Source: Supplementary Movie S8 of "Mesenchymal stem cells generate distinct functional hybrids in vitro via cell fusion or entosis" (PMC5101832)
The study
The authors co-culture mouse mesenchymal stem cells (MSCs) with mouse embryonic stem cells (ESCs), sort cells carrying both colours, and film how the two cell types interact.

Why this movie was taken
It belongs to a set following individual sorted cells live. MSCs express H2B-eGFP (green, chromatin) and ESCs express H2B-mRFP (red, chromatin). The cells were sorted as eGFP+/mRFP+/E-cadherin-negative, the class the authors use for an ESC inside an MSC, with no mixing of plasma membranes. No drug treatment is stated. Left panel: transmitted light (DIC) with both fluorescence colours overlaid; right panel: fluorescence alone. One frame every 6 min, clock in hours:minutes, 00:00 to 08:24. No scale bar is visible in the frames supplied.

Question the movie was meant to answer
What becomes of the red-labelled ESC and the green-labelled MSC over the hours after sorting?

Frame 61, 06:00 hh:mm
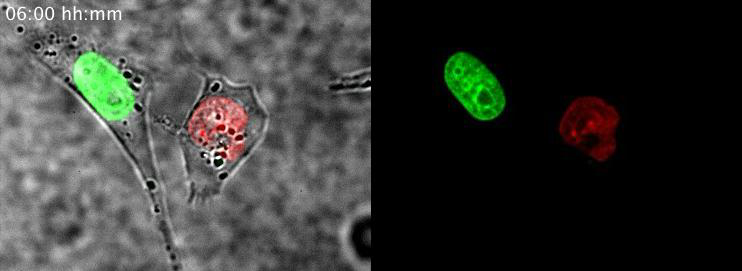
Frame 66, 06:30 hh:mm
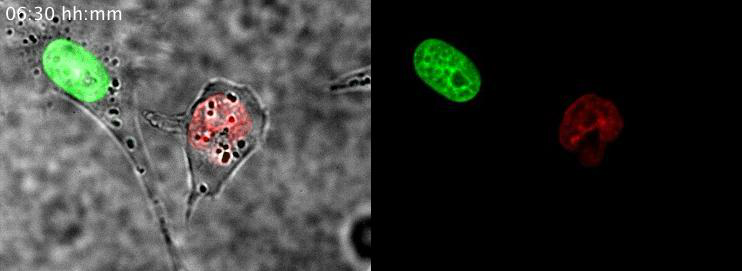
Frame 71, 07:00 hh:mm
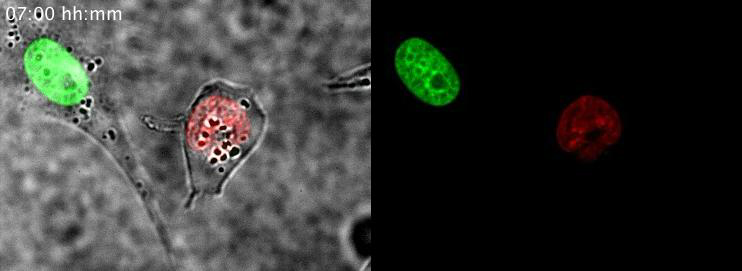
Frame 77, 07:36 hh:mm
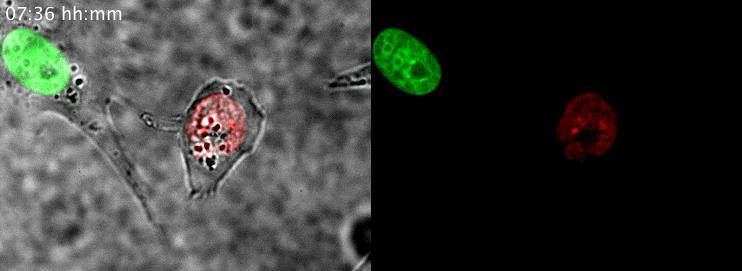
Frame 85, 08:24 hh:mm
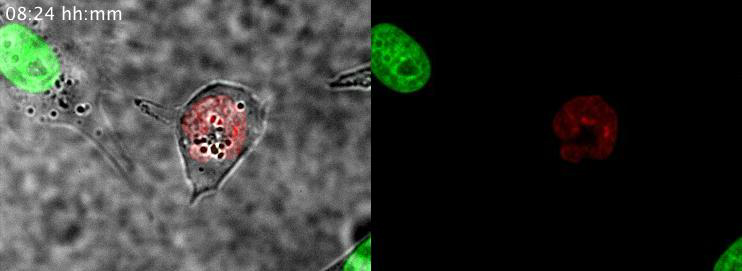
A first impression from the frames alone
The ESC nucleus develops a persistent central pocket and becomes ring- to C-shaped around a cluster of vesicles, after it has left the MSC. Seen: from 05:42 a dark H2B-mRFP-poor pocket forms, persists and migrates. At 07:24 the nucleus is nearly a ring round it, and at 07:54 to 08:24 it is an open C, with the refractile vesicles gathered over the hole. Earlier dents were at the edge and resolved within about 30 min; this one lasts over 2 h. Established: lysosomes and late endosomes often collect near the centrosome by dynein transport, and ring-shaped nuclei can form round a centrosome. Inference: the vesicles may mark a centrosome whose microtubules invaginate a soft envelope, so they would be passengers rather than wedges. This alternative is not in the notes. Vesicle wedging or optical shading remains possible, though the pocket opens to the nuclear edge, which shading explains less well.

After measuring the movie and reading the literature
Stem cell nucleus hollows into a C shape
One released mouse embryonic stem cell's nucleus slowly hollows into a C beside a cluster of vesicles, and one of five unreleased stem cells also does so, so release is not needed; the cause is untested.

What cannot be decided comes first. The movie has no centrosome, microtubule, lamin or organelle marker, no z-stack and no unpaired control, so the proposed centrosome mechanism is untested.

What is seen: in the one released embryonic stem cell, the nucleus hollows out. Between 03:18 and 05:24 dark areas in the H2B signal are small and brief (above 40 px in 4 of 22 frames). From 05:30 a pocket is present in 30 of 30 frames, growing from about 3% to 11% of the nuclear outline while its minimum falls to 0.06 of the nuclear median. It keeps a steady bearing, opens to the edge and gives a ring-like and then C-shaped nucleus, still there after 2.9 h.

Large-scale shading is unlikely: before the pocket, vesicles cover a similar share of the nucleus without lowering the median red signal. The small early dark spots did favour vesicles, so local shading is possible. A single plane also allows a tilting or flattening nucleus to reveal an existing dent.

Release is not required. In movie S3 the upper of two stem cells, still beside its host's curved nucleus, has a pocket of 7-14% of the outline in every sampled frame for the last 3.6 h, opening to a C for about the last 0.8 h. S7 starts with a transient cleft. S4 and S6 show none in sampled frames, and the lower S3 cell shows only a passing notch. Altogether 2 of 6 paired cells have a lasting pocket.

The vesicles' role is mixed. Simple overlap is nearly twice coverage from 05:30 (0.54 against 0.29), which favours wedging. Rotating the pocket as a control gives clear enrichment only in the last 50 minutes (6 of 9 frames). In S3 overlap runs from below coverage to about 1.7 times it. Passengers or wedges cannot be told apart.

The paper reports this movie only as escape. Its Figure 2a contains unremarked C-shaped and holed red nuclei at 24 h, one with no visible green. The nearest opened paper, on lamin-poor HL-60 cells, describes lobes round the centrosome and a need for microtubules, but over days, with no effect of 2-4 h treatments. Mouse stem-cell nuclei are known to be irregular. Best reading: a real indentation of a soft nucleus, ordinary in kind, not dependent on release. Staining centrosome and lamin B1 in 3D, in paired and never-paired cells, would settle the cause.

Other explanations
1. Vesicle cluster wedges the nucleus (about 30%). For: overlap 0.54 against 0.29 from 05:30; rotation enrichment 1.40 at 77-85; S3 late overlap 0.27-0.43 against 0.22-0.27 coverage; lipid droplets deform nuclei (abstract). Against: vesicles lay over the nucleus at 03:18-05:24 without a lasting pocket; in S3 at frames 100-104 overlap (0.09-0.14) was below coverage (0.15-0.21).
2. A flattening or tilting nucleus brings an existing dent or lobe into one confocal plane (about 15%). For: single plane; hull grows from 2732 to 3806 px; an early pocket vanished as focus changed. Against: growth over 2.9 h at a stable bearing.
3. Shading, bleaching or codec (about 5%). For: small dark spots at 34-55 lie preferentially under vesicles (0.59 against 0.31). Against: median ratio 1.00 there; local deepening deficit.
4. Release itself is the cause (under 5%). Against: S3 upper ESC is unreleased; S7 cleft at the start; early pocket in the same cell.
5. Early death or a nucleolus (about 5%). Against: pocket opens to the edge; cell stays spread to 08:24. Later fate is unseen.

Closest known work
Nearest: PMC516025 (opened, passages). In lamin A/C- and B1-poor HL-60 cells, lobulation needs microtubules, the centrosome is often surrounded by lobes, and the authors model dynein-driven invagination. Same geometry. Differs: human cells, days of retinoic acid, markers used; 2-4 h drug treatments had no obvious effect. Left as new: only the live time course in one released mouse ESC, without markers.
PMC5237523 (opened, passages): undifferentiated mouse ES nuclei are irregular flattened ovals; lmna-/- often irregular. No live C shape or vesicles.
PMC12174318 (opened, passages): microtubule-associated nuclear invaginations, increased by Lmna loss, in damaged MEFs.
PMC10120019 (not opened, abstract): lipid droplets deform hepatocyte nuclei; supports wedging.
PMC10822581 (not opened, abstract): toroidal nuclei as a chromosomal-instability marker.
One search on entosis release (abstracts only) showed no report of this.

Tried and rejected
Rejected: bleaching or scaling; release as a necessary cause. Not settled: vesicle wedging (overlap test for it, rotation test weak before frame 77); shading by single vesicles (small spots enriched under vesicles, medians unaffected). Not possible: locating the centrosome, 3D shape, unpaired control. The DIC dark-core mask may include nuclear texture as well as vesicles. S3 depths near 0 come from a compressed channel with green bleed-through masked and are not comparable with the main movie. S3 small early pockets at frames 20 and 70 lay mostly under vesicles (0.89, 0.86), again allowing local shading.

